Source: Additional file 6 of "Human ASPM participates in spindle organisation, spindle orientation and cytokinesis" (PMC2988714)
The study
The authors examine the human protein ASPM, whose gene is mutated in primary microcephaly, in dividing cultured cells. They use siRNA against ASPM, patient fibroblasts and expressed fragments of the protein.

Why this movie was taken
It is one of the live recordings of cells treated with siRNA; a companion movie shows a cell given control siRNA against luciferase (GL3). Here, human U2OS osteosarcoma cells received the ASPM siRNA ASP1, and imaging began about 72 h after transfection. Single panel, phase contrast, greyscale, with no fluorescent marker; ×40 oil objective on an inverted microscope, cells on a glass-bottomed dish at 37°C. The methods state one image per minute over 4 h, but the file has 361 frames, so the exact interval and duration of this file are unsure. No scale bar is visible in the frames checked.

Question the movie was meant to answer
How does a U2OS cell treated with ASPM siRNA behave over time, including any division, its orientation relative to the dish, and its outcome?

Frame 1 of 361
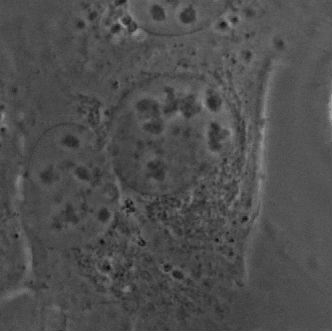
These U2OS cells are in interphase, spread flat on the glass, each nucleus still enclosed by its envelope. The central nucleus has a smooth, rounded rim and several dense, irregular nucleoli, where ribosomes are being made. Its nucleoplasm is fairly even, with no clear condensed chromosomes, although phase contrast alone cannot exclude very early prophase. Granular cytoplasm, probably rich in mitochondria and vesicles, crowds one side of it. A second nucleus with several nucleoli lies close by. A faint bright line between them could be a cell border, but I can't exclude one binucleate cell, which would hint at an earlier failed cytokinesis.

To divide, such a cell normally disassembles its nucleoli and envelope, rounds up, and builds a bipolar spindle. Cortical pulling on astral microtubules usually keeps that spindle roughly parallel to the dish, so both daughters respread on the glass after the cleavage furrow closes. From other work, ASPM binds microtubule minus ends, concentrates at spindle poles and later gathers at the outer ends of the central spindle; antibody studies disagree about the midbody itself, and full-length GFP-ASPM was absent from it (PMC10047693).

About 72 h after ASPM siRNA, the protein is presumably depleted, though nothing here measures it. The test is whether a cell enters mitosis, how its division axis lies relative to the dish, and whether two daughters separate.

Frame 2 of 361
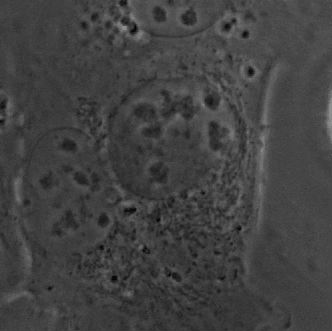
The cells stay in interphase, and the central cell shows no step toward division: its nuclear envelope is still a continuous rim, and its nucleoli keep their number and arrangement. Because nucleoli normally disperse during prophase as ribosomal RNA synthesis shuts down, their persistence argues against imminent envelope breakdown. The neighbouring nucleus is equally unchanged.

The cytoplasm is the active part. Vesicles and granules beside and below the central nucleus have changed position and grouping, including the dense cluster at its lower edge, while the nucleoli hardly move relative to one another. This probably reflects motor-driven transport along microtubules plus local jostling, although a small focus change may account for some granules sharpening or fading. Such traffic is ordinary for a living interphase cell and says nothing specific about ASPM loss. The bright line between the two nuclei is now less distinct, so whether they share one cytoplasm remains unresolved.

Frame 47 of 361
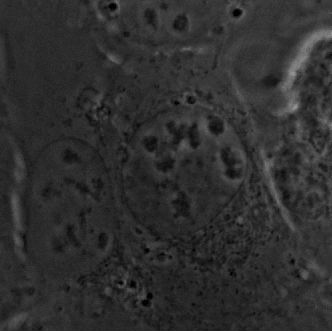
The central cell stays in interphase: its envelope remains intact and its nucleoli keep their pattern. Its nucleus has moved, though, away from the nucleus of the cell above and into the granular cytoplasm on its other side, which now looks more compact. The upper nucleus barely shifts, so stage drift alone doesn't explain this. Microtubule motors or actomyosin forces on the envelope probably move it as the cell's margins remodel.

The larger event is beside it. A tall, bright-haloed cell enters the once-open space by frame 9, and by frames 32 to 39 two rounded bodies lie against each other. By frame 47 the lower one has largely lost its halo and shows granular cytoplasm against the central cell's border, so it is flattening onto the glass. These may be daughters respreading after mitosis, but no furrow or chromosomes are visible, so two loosely attached cells moving in remain possible. ASPM loss can't be judged from this pair.

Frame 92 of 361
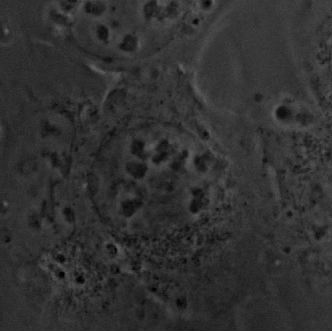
The central cell stays in interphase but rocks its nucleus. The nucleoli first drift slightly counter-clockwise, then swing clockwise together by roughly 45° between frames 77 and 85, fall partway back around frames 87 and 88, and swing clockwise again by 91, keeping nearly the same pattern. The nucleus of the cell above turns little, so the dish hasn't rotated. The granular cytoplasm also swings from beside the nucleus to beneath it, as if the nucleus and its surroundings move as a unit. In other cultured cells, dynein on microtubules turns the nucleus through links to its envelope; that probably happens here, and the back-and-forth suggests opposing pulls rather than one steady drive. The envelope rim is harder to follow where granules now crowd it, but the dense nucleoli argue against breakdown.

Beside it, the last bright-haloed cell loses its halo by about frame 81, so it has flattened or moved off, while the lower one remains spread. Bright margins and a gap now partly set off the cell above, favouring separate cells over one binucleate cell. No mitosis is visible yet, so ASPM's role remains untested.

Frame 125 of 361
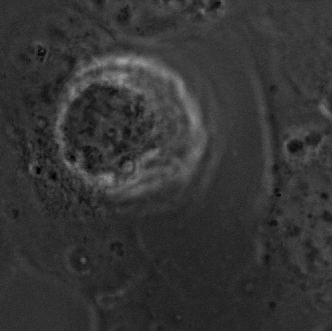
The central cell has entered mitosis. Just before, its nucleus swings back counter-clockwise by about 40° between frames 92 and 97, undoing most of its earlier turn. The nucleoli are still dense at frame 101, fade from 103 and can't be recognised by 106, when no nuclear rim can be traced, so the envelope has probably broken down. The margin draws in fastest over frames 102 to 106, leaving thin retraction fibres anchored to the old footprint. Adhesion loss, a contractile actomyosin cortex and osmotic swelling normally drive such rounding and make room for the spindle.

The rounded cell is not quiet. Small blebs come and go on its open side at frames 110, 113 and 118, and larger lobes follow at 121 and 123. The cell in the companion control movie stays smooth and shows its metaphase plate edge-on as a dark row of chromosomes; no such row appears here. The plate may lie face-on, on an upright or tilted spindle, or may not have formed.

From frame 120, when focus also changes, the sharp granular mass sits to one side under a smooth, blurred body. This may be the overhang of a tall, tilted cell rather than a second daughter, since no furrow is visible. Tilting would fit weakened spindle orientation after ASPM depletion, but isn't yet proven.

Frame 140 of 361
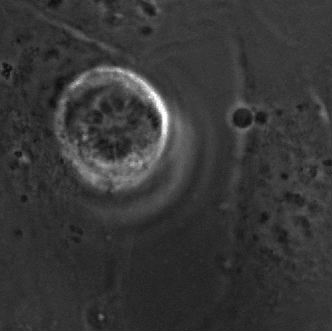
The mitotic cell's cortex stays unstable and then settles. A large rounded bleb pushes out at frame 126, others follow to frame 135, including a broad bulge toward the open space around frame 133, and by frame 137 the outline is smooth and round again. Blebs normally form where pressure from actomyosin contraction lifts membrane off a weak cortex, then retract as actin reassembles.

The smooth, granule-poor crescent beside the granular mass behaves differently: it persists between blebs and is still there at frames 136 to 138. So it is probably a steady overhang of the tall cell above the focal plane, with blebs added to it, rather than a bleb alone.

By frame 139 the sharp outline has drawn in on that side, leaving a blurred arc outside it. That could be one lobe of a cell pinching along a steep axis, but the focus probably shifted too, and no furrow is visible. At frame 140, dense lobes form a ring around a paler centre, resembling a chromosome rosette seen down the spindle axis. If so, the spindle stands nearly upright, as weakened orientation after ASPM depletion could allow, though vesicles could mimic this without a DNA marker.

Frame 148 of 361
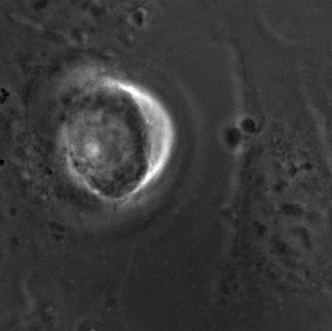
The mitotic cell is losing its round shape, probably because its cortex is contracting unevenly as it nears or begins division. It becomes oval and slightly angular over frames 143 to 145. Then, at frames 147 to 148, a smooth bulge pushes out toward the open space, setting a clear, granule-poor crescent against the dense, granular cell body.

Cytoplasm pressed out ahead of its organelles would look like this, so a large bleb is the simplest reading. In other cells, such blebs are common at anaphase and cytokinesis, when the cortex contracts. The alternative is a second daughter overlapping the first at another height, since another blurred margin also appears on the opposite side. No furrow or second granular body confirms this.

The lobed ring at frame 140 breaks up by 141 and is gone by 143. Anaphase could disperse a rosette, but the focus also shifts, so my upright-spindle reading is weakened, and an ASPM effect on orientation remains unproven.

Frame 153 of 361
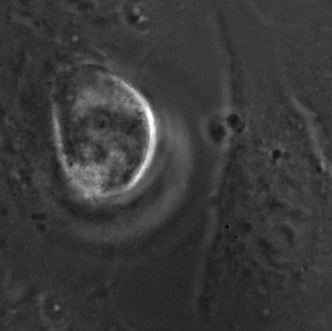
The mitotic cell now looks increasingly like two bodies at different heights, which would fit a division tilted steeply to the dish. Its clear crescent narrows through frames 150 and 151 and is gone by 152, as expected if a bleb refills with cytoplasm or retracts. Over the same frames, a broad blurred arc strengthens beyond and below the sharp body. Because it lies mainly on one side, a second daughter held above the focal plane is plausible, although the defocused upper part of a single leaning cell could look similar.

The sharp body lengthens and straightens along its neighbour, and by frame 153 its upper margin has lost much of its bright halo. It may be starting to flatten and re-adhere there, as cells do on leaving mitosis. Granules are regrouping, with a darker middle between paler ends, but I can't identify chromosomes or a furrow. Misorientation after ASPM depletion thus gains support, without proof of division.

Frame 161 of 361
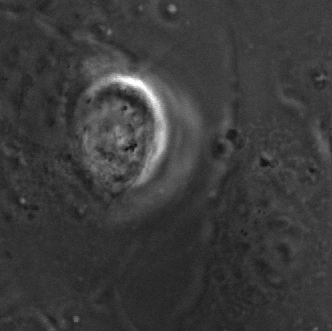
The mitotic cell is probably starting to lower and re-adhere along the side facing its flat neighbour, while its opposite side stays tall. Through frames 154 to 158 a smooth, granule-poor cap sits at its upper end, set off from the rounding granular mass, perhaps another bleb or part of an overlapping body. By frames 160 and 161 the cap has mostly gone, and the halo has faded along the neighbour-facing margin, where cytoplasm grades into its surroundings. In cells leaving mitosis, relaxing cortical tension and new adhesions produce such thinning, though a focus change contributes.

The upper margin, which I thought was flattening at frame 153, is brightly haloed again, so re-adhesion there was premature.

The blurred arc persists on the tall side, still compatible with a second daughter at another height, but it shows no granules or closed outline. The compact dark cluster is more likely vesicles than chromosomes. Without reformed nuclei or a furrow, division and misorientation remain unproven.

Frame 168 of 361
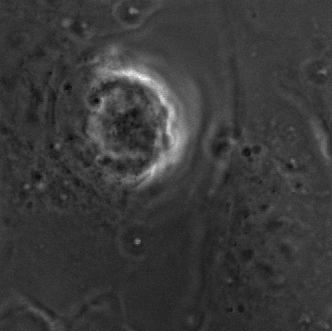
A second rounded body now shows more strongly beside the sharp one, so the cell looks increasingly like two lobes stacked at different heights. The blurred arc that lay below and outside the sharp body swings round to its upper open side over frames 161 to 163, while the neighbour across the gap keeps its place. By frames 162 to 165 it is a broad, round outline reaching well beyond the sharp margin, then it narrows from 166. A daughter lobe tilting over its partner would produce this, as expected after division steeply angled to the dish. The defocused top of a single leaning cell is still possible, because no granules or furrow can be seen in it and focus also changes.

The sharp cortex also becomes uneven: its open edge is kinked at frame 164, smooth at 165, frayed along the upper side at 166 and scalloped with small lobes by 168. Small blebs or early ruffles would look like this, as cortical tension falls on leaving mitosis, but the outline hasn't widened.

Inside, granules regroup into a darker central patch with a paler surround by 167 and 168. It has no rim or nucleoli, so I can't call it a reforming nucleus. Mitotic exit and ASPM-related misorientation remain unproven.

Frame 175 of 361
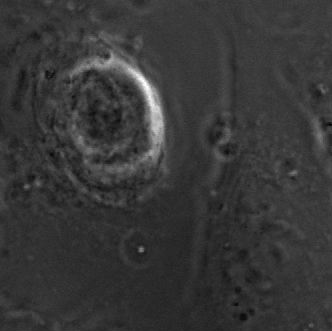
The rounded cell appears to be respreading from its base, as cells do when mitotic cortical tension falls and actin-driven protrusion resumes. From about frame 171, a thin, granular skirt becomes clearer around its lower side, and by frames 173 to 175 it has a continuous outer outline beyond the tall body. Ruffle-like folds appear at the upper margin around frames 170 and 171. The halo on the open side broadens and dims by frames 174 and 175, so this side is probably lowering too, though focus nearer the glass would also expose a skirt already there.

The scalloped edge at frame 168 was brief: it is smooth again at 169, so it wasn't the start of steady spreading.

A round body inside a wider, flatter outline could be one daughter above another, or a single cell spreading around its thick centre. The blurred outer arc has largely faded. The central granules lie in rough rings around a darker middle, with no clear nuclear rim or nucleoli, so neither division nor an ASPM-related tilt is established.

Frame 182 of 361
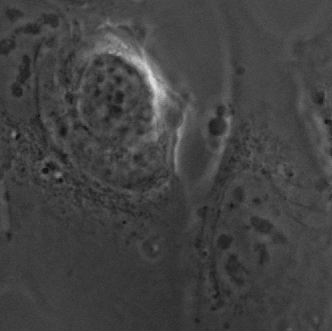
The rounded cell is now clearly leaving mitosis: it respreads and probably rebuilds a nucleus. On its open side a thin, bright-edged margin is apparent by frame 180, and by 181 to 182 it reaches toward the cell across the gap, with a short point at its upper end. Renewed actin protrusion and adhesion would produce this, supporting the respreading I suspected at frame 175.

Inside, the granules give way to several small, discrete dark bodies within a rounded domain. They emerge over frames 177 to 180, before focus jumps toward the neighbours' nucleoli at 181, so focus alone doesn't create them. Many small nucleoli commonly appear as ribosomal RNA synthesis restarts in early G1. Vesicles remain possible, because the domain's rim is incomplete.

Smaller dark spots lie below this domain, but without a convincing second nuclear outline. Two stacked daughters, one binucleate cell or exit without chromosome separation all remain possible, so an ASPM effect isn't established.

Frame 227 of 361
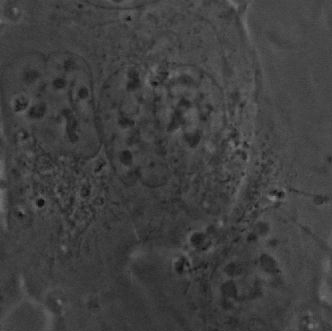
The cell has completed mitotic exit and probably holds two nuclei. Its actin-driven lamella crosses the gap by frame 189 and meets the neighbour by 197, yet its thick centre stays tall until the halo shrinks after 212 and is gone by 219, as adhesion flattens it.

Many small dark bodies become fewer, larger ones by frames 205 to 227. Early G1 nucleoli normally grow and fuse this way, strengthening the nuclear reading at frame 182.

By frame 212 a round domain sits higher, overlapping a lower one beside it, with dark granules along their boundary. By 227 flattening reveals two overlapping, faintly rimmed outlines, each with nucleoli; the lower-lying one is lobed at its end. Stacked nuclei settling side by side would fit chromosome separation along a steeply tilted axis.

No cell border is visible between them, favouring a binucleate cell after failed cytokinesis, although overlapping daughters or one deeply lobed nucleus remain possible. ASPM depletion could contribute to either tilt or failure, but this cell alone can't show it.

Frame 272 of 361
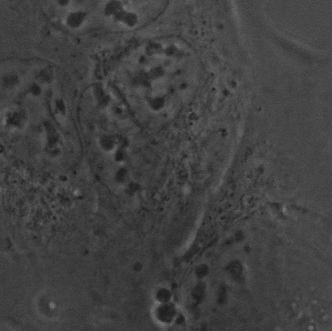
The cell now holds two distinct interphase nuclei, so chromosomes were almost certainly divided between two masses before the envelopes reformed; one deeply lobed nucleus is now unlikely. As the cell flattens, the overlap seen at frame 227 resolves: a dark boundary appears between them by frame 235, and by 272 a rounded upper nucleus lies against an elongated lower one, each with several dense nucleoli. The lobed end smooths out by about frame 257, probably as the envelope relaxes and expands.

A bright slit near the top of the contact, clearest at frames 257 to 265, may be thin cytoplasm between two envelopes or a short membrane cleft. I can't follow it as a cell border through the shared-looking granular cytoplasm below, so a binucleate cell after failed cytokinesis remains favoured over tightly apposed daughters.

The spreading margin advances along the lower neighbour and the gap below closes by frame 242, consistent with renewed adhesion. A tilted division remains plausible; causation by ASPM loss isn't shown.

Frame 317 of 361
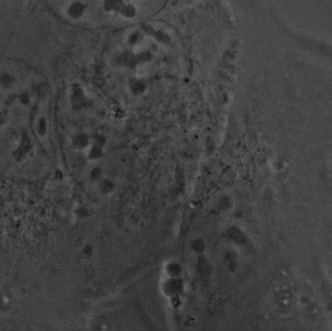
The two nuclei, still in interphase, are drawing apart while apparently sharing one cytoplasm, which strengthens the binucleate reading. Both shift toward the flat neighbour, with the rounder one also moving toward the upper cell, so their contact is reduced to the upper end by frame 317. Granular cytoplasm fills the notch between them and abuts both nuclei without a traceable border, and the bright slit of frames 257 to 265 hasn't grown into one. Microtubule motors probably move the nuclei and gather organelles around a common centre, though tightly apposed daughters with a thin, low-contrast border aren't excluded.

The upper nucleus now shows fewer, longer nucleoli, consistent with continued G1 fusion, although focus affects the smallest. The cell's bright outer margin retreats slightly and dims as the lower-right neighbour moves up beside it, so spreading has given way to border adjustment. The outcome looks like chromosome separation without completed cytokinesis; ASPM loss could contribute, but this cell alone can't show that.

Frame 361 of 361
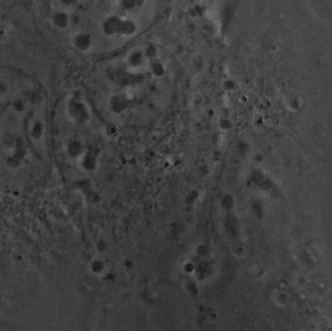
The cell ends the movie in interphase with two separate nuclei and no sign of a late split, so a binucleate outcome remains the best reading. The drawing apart I described at frame 317 doesn't continue: the straight contact between the nuclei lengthens again, clearest from frames 324 to 346, while their centres hold their distance, and only after about 346 do the centres move closer. The rounder nucleus also turns clockwise by roughly 20°, mostly after frame 340, probably through microtubule motors acting on its envelope. The dark contact line ends at a persistent granule cluster instead of running on as a border, while fine granules fill the notch below. A partial membrane or a very thin cell border still isn't excluded.

The lower-right neighbour migrates up alongside, and the cell's bright outer margin becomes fragmented as the cells flatten together.

Overall, the cell rounded up, probably segregated its chromosomes along a tilted axis, and respread without visible completion of cytokinesis. Both defects are plausible after ASPM depletion, since ASPM gathers at spindle poles and at the ends of the central spindle, where furrowing is organised, but causation needs comparison with many control cells.

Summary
A dividing cell dissolves its nucleoli and envelope, rounds up, separates chromosomes on a spindle, then cuts its cytoplasm with an actomyosin ring. Times are frame numbers because the interval is uncertain.

The central U2OS cell stayed flat with intact nucleoli through about frame 101, while its nucleus rocked: about 45° clockwise (77–85), then about 40° back (92–97). Nucleoli faded between 103 and 106 as the cell pulled in and left retraction fibres, marking mitotic entry. Its cortex bulged and blebbed from about 110 to 158, probably from actomyosin pressure. A blurred second outline lay outside the sharp body from 139 and swung round it at 161–165, suggesting a lobe at another height. No metaphase plate, anaphase or furrow could be identified.

The cell respread from about 175 to 219, probably through renewed actin protrusion and adhesion. Small dark bodies, probably new nucleoli, appeared from 177 to 180 and became fewer and larger by 227. Two overlapping nuclei were visible by 227, distinct by 272, and still close together at 361 without a traceable border between them.

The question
The movie answers partly. Outcome is the strongest part: one cell entered mitosis (103–106), exited (about 175–227) and formed two nuclei (272–361), most likely sharing one cytoplasm after failed cytokinesis. A thin border between overlapping daughters isn't excluded.

Orientation is inferred. The control movie shows what a flat division looks like in the same contrast: a dark plate seen edge-on, chromosome masses separating sideways, a furrow within a few frames, and two daughters side by side. None of these appears here. Together with the second outline (139–165) and the overlapping nuclei (about 204–227), this fits division steeply tilted to the dish, but spindle and chromosomes were never resolved and focus shifted. The possible rosette at 140 was too brief to rely on.

Misorientation and failed cytokinesis are both plausible after ASPM depletion; in ASPM-depleted HeLa cells, misoriented spindles are more frequent (PMC10047693). Causation requires measured knockdown and many cells, since one treated and one control cell can't establish it.

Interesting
1. The nucleus rocked just before mitosis, turning clockwise and then nearly back, with nearby granular cytoplasm following the clockwise turn. Opposing motors could do this: before mitosis, dynein and kinesin-1 act on the nucleus in opposite directions (PMC2850381). The rocking is clear; its link to mitotic entry is a guess. Test: label centrosomes and envelope, inhibit each motor, and compare rotation in non-dividing cells.

2. About 70 frames separate nucleolar loss from clear respreading, with repeated blebbing. The control cell took roughly 35 frames and its rounded surface stayed smooth until after furrowing. This could mean slow mitosis, slow respreading of a tall cell, or uneven cortical contractility. The blebbing is certain; a delay isn't, because the two files may not share an interval and each shows one cell. Test: time envelope breakdown to anaphase with labelled histone and myosin, in control, depleted and siRNA-resistant ASPM-rescued cells.

3. The two nuclei finish with different shapes and apparent sizes, the upper rounder and the other elongated. Unequal chromosome segregation could cause this, but crowding or viewing angle is equally plausible, so confidence is low. Test: three-dimensional imaging with DNA content, chromosome counts by FISH, and a membrane marker, which would also settle whether the cell is binucleate.

